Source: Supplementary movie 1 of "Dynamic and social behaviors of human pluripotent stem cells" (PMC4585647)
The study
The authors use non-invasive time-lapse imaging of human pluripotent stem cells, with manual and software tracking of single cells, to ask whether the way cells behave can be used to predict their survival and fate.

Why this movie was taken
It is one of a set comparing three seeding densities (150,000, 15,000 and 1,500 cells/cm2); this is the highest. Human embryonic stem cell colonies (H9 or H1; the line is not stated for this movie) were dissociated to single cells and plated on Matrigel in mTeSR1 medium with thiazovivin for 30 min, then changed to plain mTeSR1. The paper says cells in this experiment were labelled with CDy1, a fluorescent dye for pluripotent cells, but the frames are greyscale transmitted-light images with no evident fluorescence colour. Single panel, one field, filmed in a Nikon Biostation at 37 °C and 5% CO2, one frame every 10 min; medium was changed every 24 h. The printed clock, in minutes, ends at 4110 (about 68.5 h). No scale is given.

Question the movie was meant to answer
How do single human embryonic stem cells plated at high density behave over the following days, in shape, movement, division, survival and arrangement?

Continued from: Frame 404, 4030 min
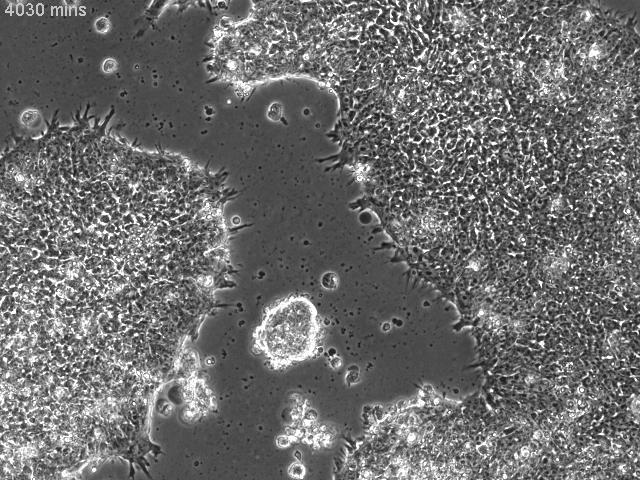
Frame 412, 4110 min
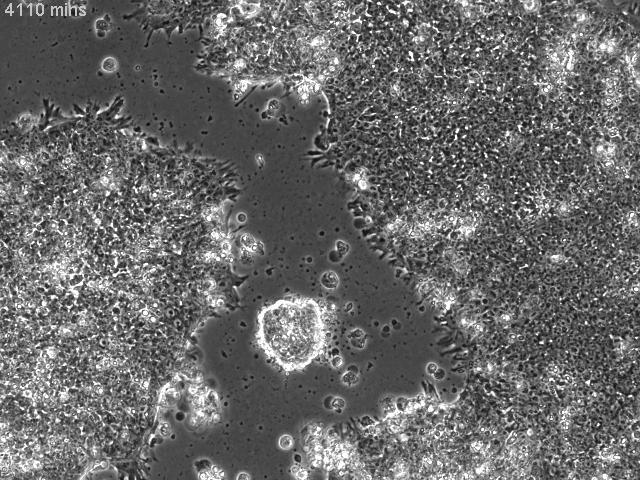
The sheets answer this feed by spreading, not by the contraction I expected. The upper arc fills downward, and its smooth bright rim gives way to an uneven, partly spiky margin. The left-hand colony's upper right edge changes in the same way, while the right-hand sheet creeps into the gap behind dark protrusions. Probably Rac-driven, integrin-anchored protrusion is replacing contractile edge cables. My feeding–contraction link therefore does not hold in general; broader anchorage and lower tension in large sheets may explain the difference.

Bright cell outlines fade into a finer, darker mosaic, consistent with cells flattening or tightening their junctions, though changing optics could contribute. Bright patches return over both sheets, either debris resettling or fresh extrusion, so the wash did not end cell loss.

The isolated colony broadens slightly and becomes squarer, then rounder, but keeps its taut rim. At this density, the movie ends with extensive cohesive sheets alongside persistent shedding; individual fates and division rates remain unresolved.

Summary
Human embryonic stem cells rebuild an epithelium by balancing grip on Matrigel against cohesion and contraction. Dissociated cells attached and spread within 60 minutes, then joined into a network of cords around cell-free openings by 420. The cords coarsened, with some local closure, until about 1060. After a probable medium change at 1070, the network tightened, tore and recoiled into islands, mostly by 1280; clear ground rose from about 11% of the field at 1060 to 56% at 1130. Recoil of severed cords shows that they were under tension, probably from actomyosin pulling through cadherin junctions against weaker integrin anchorage.

The islands rounded into compact colonies by about 2100. Larger ones began spreading from 2210, contracted after a second probable feed (2450–2480), then spread again and fused from about 2750. Bright rims between spiky corners fit the contractile actin ring and large edge adhesions known to encircle pluripotent colonies (PMC6802214); they disappeared where colonies met, suggesting that new junctions dissolved contractile edges. By 4110 two extensive, tightly packed sheets dominated, with one isolated compact colony between them. Round bodies and debris were shed throughout, so tissue formation and probable cell loss ran together.

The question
The movie answers this partly. Shape and arrangement are clear: separate round cells (0) become spread and polarised (60), then networked (420–1080), gathered into colonies (2440) and merged into sheets (3290–4110). Movement is clear as collective behaviour: contraction, tearing, spreading and fusion. Individual paths are lost in the crowding.

Survival is clear only for the population. Cohesive colonies persist, while washes at 1070, 2450 and 4030 remove much loose, probably dying material. Division is not resolved. The larger area of still tightly packed cells at 4110 favours net growth, but inflow and flattening contribute. This movie alone cannot show that high density caused these outcomes.

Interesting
First, the network ruptured within an hour of a probable feed; the second feed brought contraction without tearing, the third spreading. Tissue geometry may set the response to feeding. Alternatively, the first visible exchange may have washed out residual ROCK inhibitor: no earlier exchange is seen, and cells were long-tailed and spread until then, although the protocol puts thiazovivin removal at 30 minutes. I am confident of the sequence, less of the cause. Myosin reporters and traction microscopy, comparing fresh, conditioned and pH-matched medium, flow alone, and a first change made with or without inhibitor, would test it.

Second, rims vanished at contacts, while the last isolated colony became smaller and rounder between 3290 and 4020. Contact may release contractile edges and favour spreading. I am moderately confident about rim loss, but size or viability could explain the isolated colony. Image E-cadherin and phospho-myosin, and compare size-matched colonies with and without neighbours or with E-cadherin blocked.

Third, round bodies repeatedly collected at seams and over crowded sheets, and many washed off. This could be crowding-driven extrusion of dying cells, but trapped debris is possible; confidence is low to moderate. Track nuclei with a live caspase reporter and test whether collected bodies are viable.

